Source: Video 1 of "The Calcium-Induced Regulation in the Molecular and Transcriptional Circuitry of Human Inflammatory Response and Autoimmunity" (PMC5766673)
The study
The authors culture primary synovial fibroblasts from the knee synovium of rheumatoid arthritis patients, treat them with celastrol, a compound from the medicinal herb Tripterygium wilfordii, and study cytosolic calcium and the expression of inflammation and immunity genes, with or without the calcium chelator BAPTA/AM.

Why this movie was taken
It is the single-cell live imaging that accompanies a plate-reader calcium assay. Cells were loaded with the calcium-sensitive dye FLIPR Calcium 6 (green, 525 nm; brighter when cytosolic calcium is higher), washed, and imaged by epifluorescence (DeltaVision Elite) in real-time mode while 1 µM celastrol was added in HBSS buffer. The exact frame of addition is not stated. One field, one channel, no separate control panel. 241 frames, about 1 s apart, for 4 min; the clock is printed in the frames. Scale bar 25 µm.

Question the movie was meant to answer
Does the calcium dye signal in individual fibroblasts change over the recording with celastrol, and if so when, in which direction, and in which cells?

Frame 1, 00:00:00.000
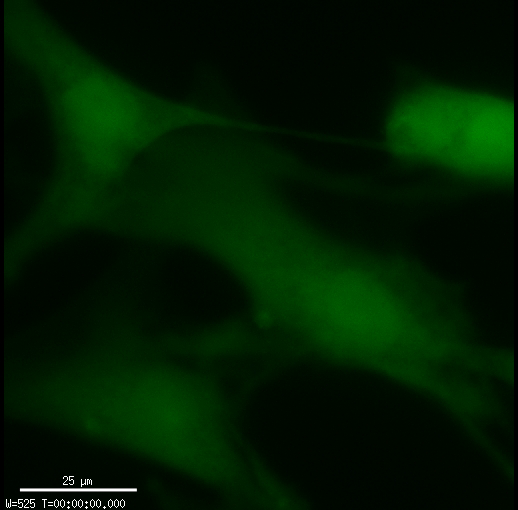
These are synovial fibroblasts from a rheumatoid joint, the lining cells that in disease release cytokines and matrix-degrading enzymes. Like other fibroblasts, they normally hold cytosolic calcium near 100 nM: plasma-membrane pumps and exchangers expel it and SERCA pumps load it into the endoplasmic reticulum, from which IP3 receptors can release it, with store-operated channels refilling the loss. Celastrol tests that balance. Other work has linked it to SERCA inhibition, which would let the ER leak unopposed, but this movie reads only the cytosolic outcome.

At the first time point the cells give low to moderate calcium-dye signal, the baseline for what follows, though the frame cannot show whether celastrol has arrived. At least three fibroblasts are well spread and adherent, with long tapering processes; one extends a thin process toward a compact neighbour. Each spread cell is brightest around its nucleus, probably because the body is thickest there and epifluorescence sums signal through depth, so this need not be a calcium gradient. The compact cell is clearly brightest. It may have higher resting calcium, but greater thickness or dye loading would look the same with a single-wavelength dye, so each cell is best compared with its own starting level.

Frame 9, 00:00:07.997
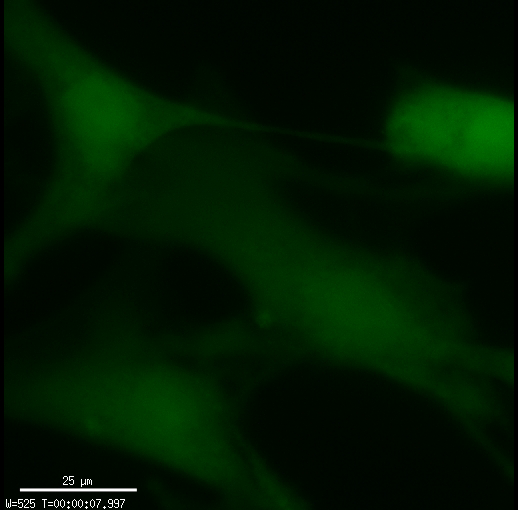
The central spread fibroblast is probably lowering its cytosolic calcium, the opposite of a celastrol-evoked rise. Its calcium-dye signal falls by about 30% through the nucleus, body and broad process together, mostly in the first 4 s, then more slowly. The process beside the lower fibroblast loses about a quarter. The compact cell and the fibroblast with the thin process dim by only about 10%, and the lower spread cell by about 5%.

Bleaching should take a similar fraction from every cell, so it may explain the slight shared loss but not easily the larger drop in the central cell. The outlines stay put, which argues against retraction, although a small focus shift could contribute. A fall within seconds fits the end of a calcium transient that began before recording, perhaps spontaneous or triggered by washing, with plasma-membrane pumps and SERCA clearing the ion. If so, my calling the first frame the baseline was premature for this cell: its starting level was probably above rest. No cell yet shows a rise attributable to celastrol.

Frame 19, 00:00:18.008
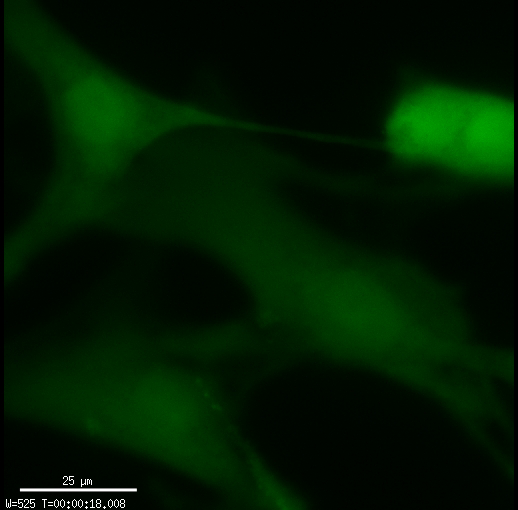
The compact cell is raising its cytosolic calcium within about 2 s of a disturbance to the dish. Between 14 and 16 s the cell-free background suddenly drops by about two thirds, then partly recovers, while focus shifts and small puncta sharpen. Liquid or a pipette entering the light path could do this, so it is the best candidate for the moment celastrol was added, though the frames do not label it. From about 16.5 s the compact cell's calcium-dye signal climbs, by 18 s reaching roughly 80% above its 8 s level at the end facing the thin process, 55% in the rest of the cytoplasm and 35% in the rounded, probably nuclear region. Its boundary stays in place, so contraction does not explain the rise, and a gain this large while the lower cell's body gains only a few per cent is hard to blame on focus.

So fast a rise fits calcium channels opening, either IP3 receptors in the ER or entry channels in the plasma membrane; slow ER leak after SERCA inhibition would usually build more gradually. Mechanical stimulation is a real alternative to the drug: in human mesenchymal stromal cells, fluid shear alone evokes a calcium transient within 10 s (PMC4642269). The central fibroblast gains only slightly, mostly as its nucleus sharpens, so the response is not yet shared.

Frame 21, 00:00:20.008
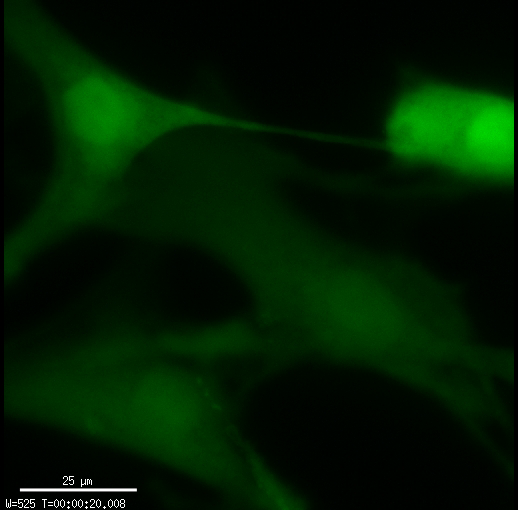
The calcium rise now involves most of the fibroblasts in view. In the compact cell the dye signal slows its climb in the cytoplasm but gains a further 37% in a rounded region that is probably the nucleus, about 1 s behind the cytoplasm. Calcium reaches the nucleus through its pores, so a short lag is expected.

The fibroblast with the thin process is responding strongly. The base of that process, on the side toward the compact cell, gains about 54% in 2 s, and the nucleus follows about 1 s later with a 40% gain. The process beside the lower fibroblast gains about two thirds, and the lower fibroblast itself begins to rise, more in its long arm than around its nucleus, although an overlapping neighbour may contribute to the arm. Only the central fibroblast stays level. Focus has moved and sharpens nuclear edges, but gains this large across diffuse cytoplasm, absent from the central cell, point to calcium.

The order, compact cell first, then the thin-process base and its nucleus, resembles a front passing through that cell. Near-simultaneous onset within about 4 s of the disturbance fits a shared stimulus, celastrol or flow, acting on cells of differing sensitivity. Relay from the compact cell through gap junctions or released ATP, as in astrocyte calcium waves (PMC5640625), is also possible; the frames cannot choose.

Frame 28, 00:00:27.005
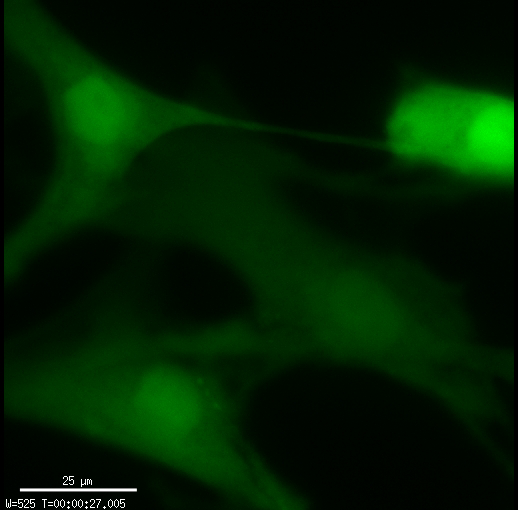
Three fibroblasts now hold raised cytosolic calcium together, each at a different stage. The lower fibroblast has been climbing since about 19 s and still is: by 27 s its dye signal is nearly double its level before the disturbance in the nucleus and about 60% higher in the cytoplasm below it. The slope is far gentler than the compact cell's, as modest channel opening or ER leak outpacing SERCA uptake would give. Its strong nuclear signal fits calcium entering through nuclear pores, though dye is also excluded from cytoplasmic organelles and nuclei often look brighter for that reason.

The thin-process cell peaks near 22 s at almost twice its earlier nuclear level, and its far arm, beyond the nucleus, peaks about 2 s later, so the rise crosses the whole cell before clearance begins. The process neighbouring the lower cell also peaks near 22 s, at more than double, and then eases back. The compact cell holds a plateau, with influx or ER release roughly keeping pace with clearance.

The central fibroblast stays low, which shows the shared gains are not a field-wide brightness or focus change. Staggered onsets and slopes suggest differing sensitivity to one stimulus rather than a lone, independent event.

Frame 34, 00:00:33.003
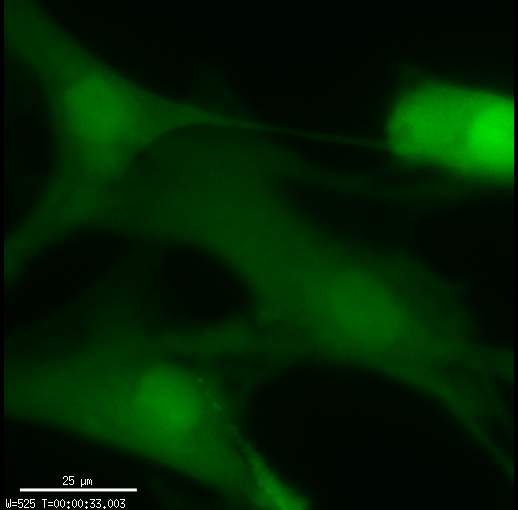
The central fibroblast is now raising its cytosolic calcium, reversing the decline it showed in the first seconds. From about 29 s its dye signal climbs gradually, reaching about 25 to 30% above its 27 s level in nucleus, body and broad process alike, with its tapering end a few seconds ahead. The background recovers from its dip at about the same time, but that offset is too small to explain the gain. The slow slope could reflect ER leak outpacing SERCA uptake, or modest calcium entry; the dye cannot separate them.

The lower fibroblast peaks near 30 to 31 s at about twice its earlier nuclear level, and the compact cell leaves its plateau at about 31 s. The thin-process cell is already well into its decline, so clearance is overtaking release or entry in the first responders as the last one starts. Near the lower cell's tapering end, a narrow, granular strip nearly doubles from about 29 s. This may be calcium signalling in an overlapping process, but its sharpening texture makes refocusing or ruffling plausible too.

All four fibroblasts and the neighbouring process have now risen within about 16 s of the disturbance. That fits one stimulus acting with different delays, though handling alone could be that stimulus.

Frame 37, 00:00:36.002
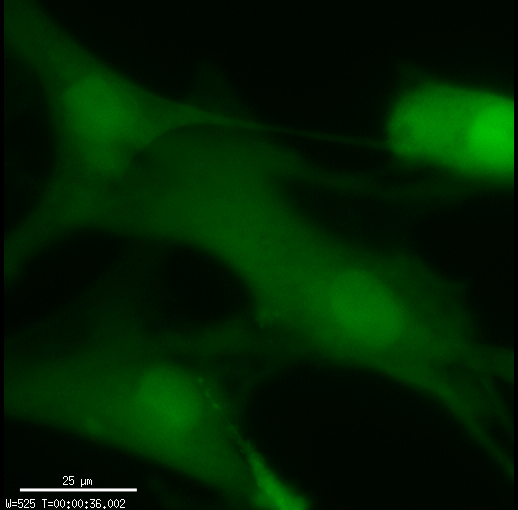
The central fibroblast is still raising its cytosolic calcium, which supports the onset near 29 s. Its dye signal gains a further 20 to 30% through the nucleus, body and broad process together, while the other cells fade. Its sharper nuclear edge means focus adds something, but the gain across the wide, diffuse process is harder to explain that way. A rise this even suggests release or entry spread over much of the cell, or diffusion too fast to resolve at one frame per second.

The first responders are clearing calcium. The compact cell loses about 16% in 3 s and the lower fibroblast about 14%, in nucleus and cytoplasm by the same fraction, so nuclear calcium is draining through the pores as fast as the cytosol falls. The thin-process cell loses about 12%. These rates are too fast, and too clearly opposed by the central cell, for bleaching. Such transients fit IP3-receptor release followed by extrusion and reuptake. They do not exclude SERCA block, because SERCA inhibitors can also give a transient as the ER empties and calcium is pumped out of the cell. The granular strip beside the lower cell changes little.

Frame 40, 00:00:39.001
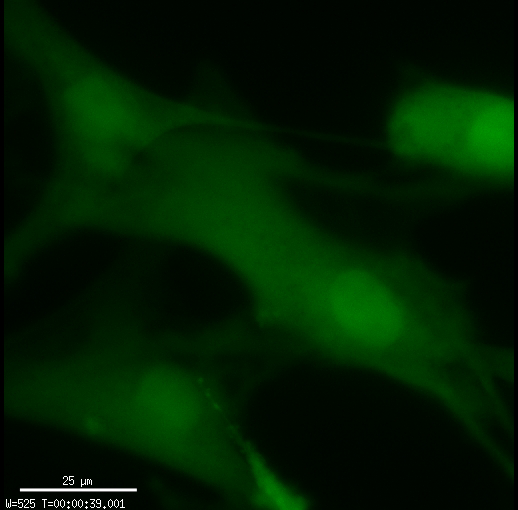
The compact fibroblast is clearing calcium quickly, about 8 s into its decline. Its dye signal loses a further 22% in 3 s, frame by frame, in cytoplasm and nucleus alike, and is approaching the level it had before the disturbance. The lower fibroblast loses about 17% and the thin-process cell about 14%. The central fibroblast reaches its peak at about 39 s, gaining a last 5 to 7% in nucleus, body and process together, roughly 70 to 130% above its level before the disturbance, so uniform bleaching cannot explain the pattern.

Plasma-membrane pumps and exchangers could produce the declines alone, with or without SERCA. The cells are out of phase because the late responder peaks while the early ones recover. Each has nevertheless risen once and turned over within about 25 s of the disturbance, so the response is shared in kind although not in timing.

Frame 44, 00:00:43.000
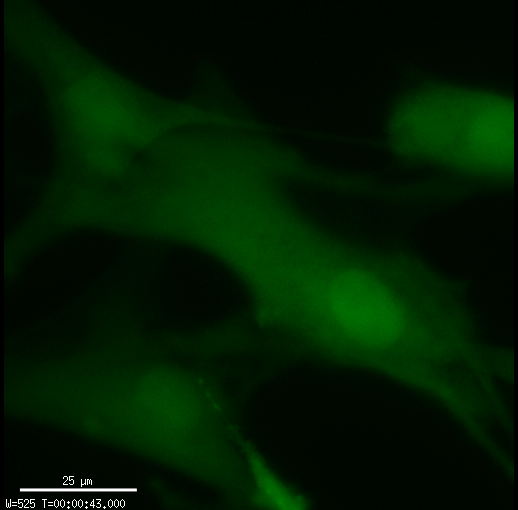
The early responders are now falling below where they began, not merely back to it. The compact cell crosses its pre-disturbance level at about 40 to 42 s and the thin-process cell at about 38 to 41 s. By 43 s they are roughly 20% and 15% below it, and the lower fibroblast's cytoplasm has just crossed too. The compact cell loses about 30% of its dye signal in these 4 s, through cytoplasm and nucleus alike, with the steps becoming smaller toward the end, as expected when pumps and exchangers work more slowly as their substrate runs down.

A fall below the starting level could mean that extrusion has lowered calcium beneath an initially raised rest, or that dye is being lost or its fluorescence reduced. Shared bleaching is an insufficient explanation, because the central fibroblast has lost only about 5% and remains far above its own earlier level. That small loss suggests its release or entry is now roughly matched by clearance. No cell shows a new rise, so the shared response so far is transient, with no sustained calcium elevation.

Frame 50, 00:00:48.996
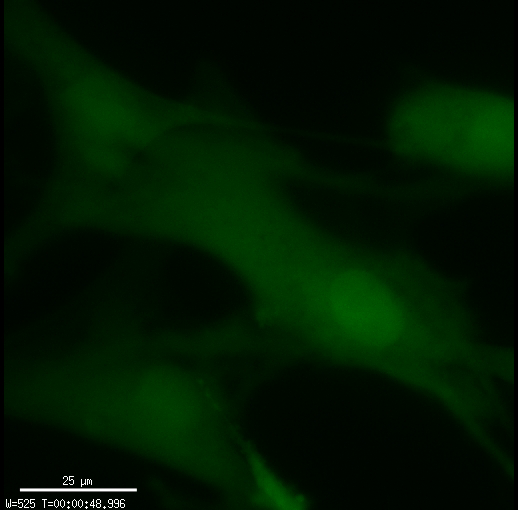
The central fibroblast has moved from balance into clearing calcium, the last cell to do so. Its dye signal falls by about 18% from 43 to 49 s through body, broad process and nucleus together, fastest from about 46 s, so the gain that began near 29 s is being lost. The compact and thin-process cells keep dimming by about 20%, to roughly two thirds of their level before the disturbance, and the lower fibroblast by about 13%. The process neighbouring the lower cell is the exception and creeps up slightly.

For the first time most of the field declines together, but the central cell is still 35 to 80% above its earlier level while the compact and thin-process cells are a third below theirs. A bleaching or illumination change would not separate them so widely. Extrusion by plasma-membrane pumps and exchangers, with or without SERCA uptake, explains the falls more simply, although dye loss or a direct effect of the drug on dye brightness could deepen them. No cell shows a new rise or a sustained elevation.

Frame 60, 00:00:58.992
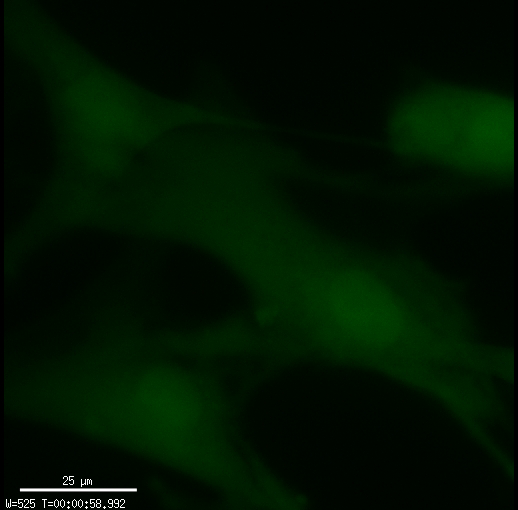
The central fibroblast is still clearing calcium, and now well into recovery. Its dye signal loses about a third through body, broad process and nucleus together, fastest until about 54 s and then more slowly, as expected when plasma-membrane pumps and exchangers, perhaps with SERCA, act on a shrinking excess. The nuclear edge blurs a little, so defocus contributes to the lost nuclear contrast, but it explains the fall across the wide body less well. By 59 s this cell is back near its level before the disturbance.

The thin-process cell dims by about 15% and the compact cell by about 11%, both now settling at roughly 55 to 60% of where they stood before they rose. The lower fibroblast's body loses least, about 6%. Losses this uneven, each following the timing of that cell's own transient, are not what bleaching alone would give.

The granular strip beside the lower cell loses most of its signal and texture. A falling calcium signal in an overlapping process is possible, but a changed focal plane or a subsiding ruffle would look the same. The shared response has ended in nearly every cell without leaving calcium raised.

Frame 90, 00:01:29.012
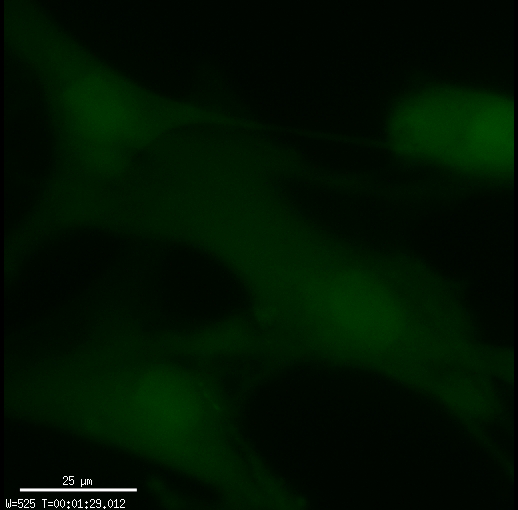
The central fibroblast has finished clearing its calcium transient and settled near a new balance, where leak and entry match removal by plasma-membrane pumps and exchangers, perhaps with SERCA. Its dye signal keeps falling through nucleus, body and tapering process until about 64 to 69 s, then drifts only slightly to 89 s. Like the early responders it ends below its level before the disturbance, by about 15 to 30%.

A full loss of SERCA uptake would be expected to let ER calcium leak out, yet no sustained rise remains. Celastrol may act more slowly, extrusion may be keeping pace, or the earlier transients may themselves have spent the stores. The compact and thin-process cells drift down by 10% or less over these 30 s, so bleaching at this pace is too slow to account for their much larger drop between 31 and 59 s, unless some dye was lost then.

The lower fibroblast's cytoplasm fades by 10 to 20%. A small spot over the lower part of its nucleus brightens near 69 s, then fades without a matching cytoplasmic rise, so an overlying structure coming into focus or a very local signal is likelier than a cell-wide one. The field is now quiet, with the shared transient over.

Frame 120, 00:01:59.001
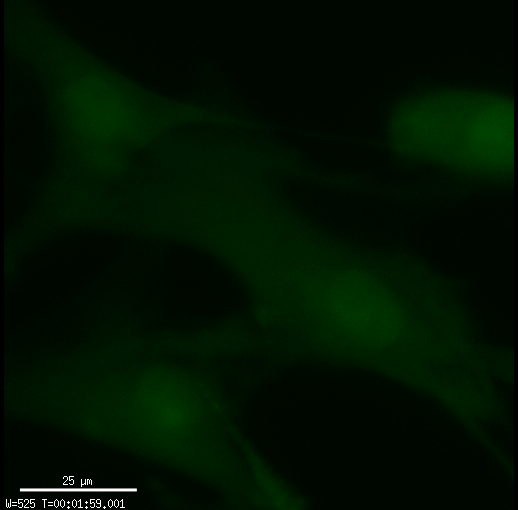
The lower fibroblast may be producing a brief, local calcium signal, while the other cells stay near rest. Its nuclear dye signal is nearly steady until 113 s, when a small spot brightens within one second in or over the lower part of the nucleus, at the same site as the weaker spot near 69 s. By 119 s it has partly faded, with no matching rise through the cytoplasm. Brief ER or nuclear-envelope release could do this, but free calcium should spread across a nucleus within about a second, so a lasting spot needs a continuing source. A nucleolus or overlying organelle moving through focus is a strong alternative.

By 119 s the strip along this cell's tapering end is also brightening again, by about half. The central cell's nuclear edge sharpens as the thin process fades, so refocusing may explain the strip, as may ruffling or local calcium entry. The central, compact and thin-process cells stay almost steady at their lowered levels, so the shared transient after the disturbance has not been followed by a second common response.

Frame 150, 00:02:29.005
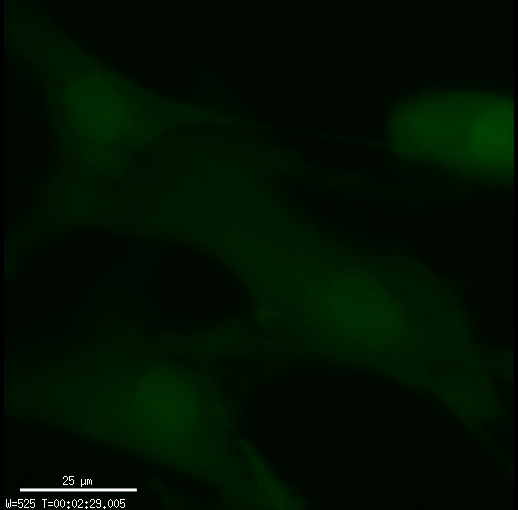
The central fibroblast fires another calcium transient and clears it within about 25 s. Its dye signal rises through nucleus, body and broad process by 124 s, peaks near 129 to 131 s about a third above its resting level, then falls by 144 to 149 s to about 20% below where it stood at 119 s. The nuclear edge sharpens at the peak, so focus adds contrast, but the gain across the diffuse process, absent from the steady compact and thin-process cells, points to calcium.

The quiet state I described at 89 s was therefore a pause between transients. This rise is about half the size of the first, and it belongs to one cell only, so it could be a late repeat of the response to the earlier disturbance or spontaneous activity. If the ER is the source, repeated release implies that SERCA can still refill it, which argues against complete block in this cell; entry channels could also produce such pulses.

As the central cell recovers, the thin-process cell also loses about 15% between about 132 and 149 s, without having risen, while the compact cell holds. The lower fibroblast's nuclear spot fades without spreading. No sustained rise follows.

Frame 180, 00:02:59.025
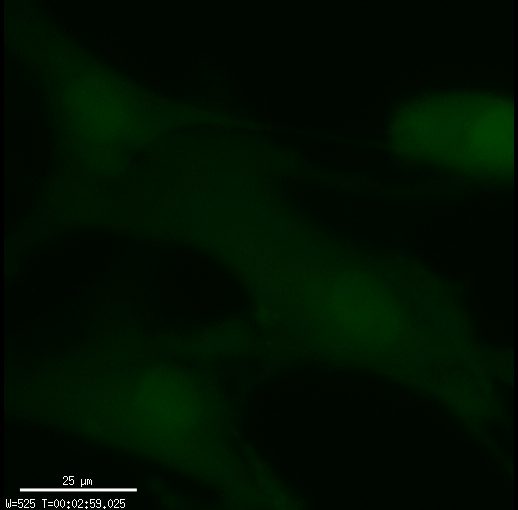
The fibroblasts are mostly quiet, with cytosolic calcium probably near rest and removal by plasma-membrane pumps and SERCA balancing entry and ER leak. From 149 to 179 s no cell shows a new transient. The dye signal drifts down instead, by about 10 to 14% in the compact and thin-process cells, 6 to 8% in the lower fibroblast and 4 to 8% in the central cell. The compact cell's loss comes mostly after 169 s. Bleaching or dye leakage probably contributes to so slow a loss, but the uneven amounts and the compact cell's late step leave room for slight calcium clearance or focus drift.

The strip along the lower fibroblast's tapering end fades over the first 10 to 15 s and stays faint, while that cell's body does not follow. Its repeated appearance and loss without a cell-wide response could be ruffling, focus or a confined calcium signal.

The central cell has not fired again in the 30 s since its last transient, so its spiking remains irregular. The transient shared by the cells after the early disturbance has left no sustained rise here.

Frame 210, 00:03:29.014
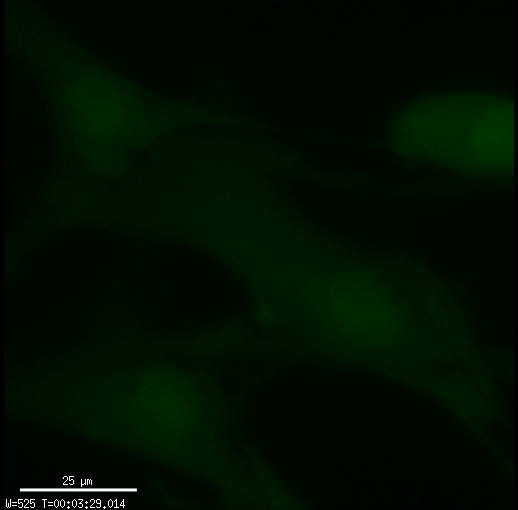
The fibroblasts stay quiet, with calcium entry and ER leak probably still matched by removal through plasma-membrane pumps and SERCA. No cell starts a transient between 179 and 209 s. The compact cell's dye signal drifts down by a further 12% or so, in cytoplasm and nucleus alike, and the lower fibroblast ends about 11% dimmer, while the central and thin-process cells lose only about 5%. Bleaching or dye leakage could account for losses this small and slow, though slight clearance cannot be excluded.

The spot over the lower fibroblast's nucleus brightens weakly near 187 to 189 s and is dimmer again by 194 s, without a matching rise in its cytoplasm. This is its third appearance at the same site. A fixed structure, such as a nucleolus or overlying organelle, passing through focus would do this, and so would a stable site of very local calcium release.

The central cell has been silent for about a minute since its last transient, longer than any clear rhythm would predict from two rises. No renewed shared rise has followed the early one.

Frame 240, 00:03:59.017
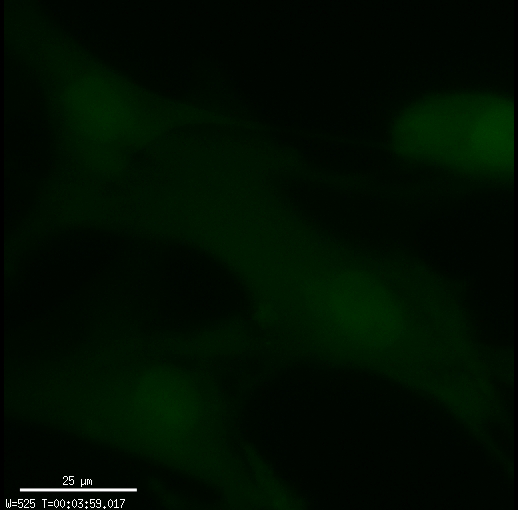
The fibroblasts end the recording quiet, with calcium entry and ER leak probably still balanced by pumps and exchangers. No cell starts a clear transient between 209 and 239 s. The dye signal fades by about 5% in the central and compact cells and by 7 to 13% in the lower and thin-process cells, no more than bleaching, dye loss or focus drift could explain. The nuclear edges sharpen slightly at the end without a matching gain in the cytoplasm, so refocusing is the likelier cause.

The central cell has now been silent for about 90 s since its last transient cleared. That weakens my argument against SERCA block: its rises may have preceded any block, and a drained ER would also fall silent, as would activity simply ending.

Over the 4 min, all four fibroblasts rose once within about 15 s of the disturbance at 14 to 16 s: compact cell, thin-process cell, lower fibroblast, then central cell, which rose again alone near 130 s. The response was shared and transient, and none of it was sustained. The timing fits celastrol arriving, but without a labelled addition or a buffer-only field, the drug cannot be separated from handling.

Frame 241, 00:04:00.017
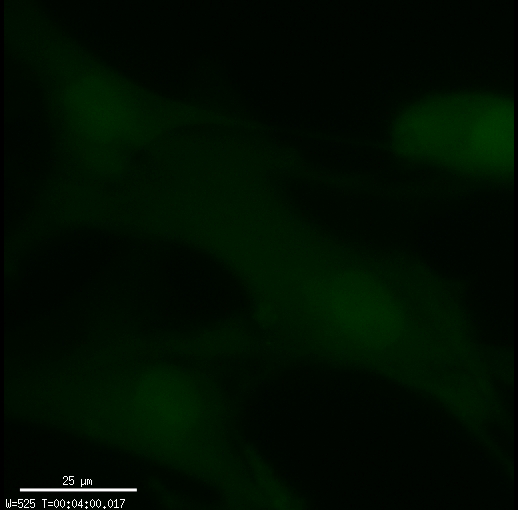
The fibroblasts do not visibly change in the final second. The calcium-dye signal in the central, compact, lower and thin-process cells stays within frame-to-frame flicker, and their outlines and nuclei hold. Calcium entry and ER leak are therefore probably still matched by removal, and no late rise is starting as the recording stops.

This steadiness describes net cytosolic calcium only. A cell with full ER stores and one whose stores have drained and whose plasma-membrane pumps have cleared the ion could look equally quiet, so the ending does not settle whether celastrol blocked SERCA. Nor does it exclude a slower response after 4 min, or a small sustained rise hidden by gradual bleaching or dye loss.

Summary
Synovial fibroblasts keep cytosolic calcium low by balancing entry and ER leak against plasma-membrane extrusion and SERCA uptake. The calcium dye reports the net result.

The central fibroblast dimmed over the first 8 s, probably clearing a transient that began before recording. At 14 to 16 s the cell-free background dipped abruptly and focus shifted, a disturbance that probably marks liquid being added. The compact cell began rising at about 16.5 s and roughly doubled. The thin-process cell followed from about 18 s and peaked near 22 s at almost twice its earlier level, as did the process beside the lower fibroblast. The lower fibroblast climbed from about 19 s and peaked near 31 s at about twice. The central cell rose from about 29 s and peaked near 39 s.

The compact cell began clearing calcium near 31 s. By about 59 s it and the thin-process cell had settled at roughly 55 to 60% of their level before the disturbance. The central cell recovered by about 69 s, rose again alone with a peak near 130 s, and cleared by about 149 s. From then on no cell started a transient. All four cells ended about 50 to 70% dimmer than they began, with lower calcium, bleaching and dye loss mixed in that final level.

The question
Yes, the calcium-dye signal changes in every fibroblast in view. It rises, then falls. The rise is shared but staggered, starting within about 15 s of the disturbance at 14 to 16 s, and roughly doubles the signal: at 27 s the compact, thin-process and lower cells are bright while the central cell is still low, and by 43 s the central cell stands out while the others have faded. No rise is sustained, and the net direction over 4 min is downward in every cell.

The timing fits a response to celastrol, but the addition is inferred, not labelled. Without a buffer-only field, fluid shear or other handling could be the trigger; flow alone evokes calcium transients in mesenchymal stromal cells (PMC4642269). The later second rise of the central cell is not tied to any event.

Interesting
First, the response has an order: compact cell, thin-process cell from the base of its process to its nucleus and then its far arm, lower fibroblast, and finally the central cell some 13 s after the first. This may be one stimulus meeting cells of differing sensitivity, or partly a relay by gap junctions or ATP. I am confident of the order, not of the cause. Timed buffer-only and celastrol additions, with gap-junction block or an ATP-degrading enzyme, would separate these.

Second, the early responders fall well below their starting level as their transients end, while the central cell is still high. Bleaching alone does not explain this. Calcium may have started above rest, stores may have emptied and the ion been pumped out, or dye may have been lost or dimmed by the drug; confidence in any one is low. A ratiometric sensor and a final calibration with ionophore would test it.

Third, the strip along the lower fibroblast's tapering end brightens from about 29 s and again from about 117 s, each time shortly before or during a rise in the central cell, and fades without a matching change in the lower cell. It may be a process of another responding cell, membrane ruffling, or refocusing; confidence is low. A calcium-insensitive membrane or volume dye, imaged through depth, would distinguish them.

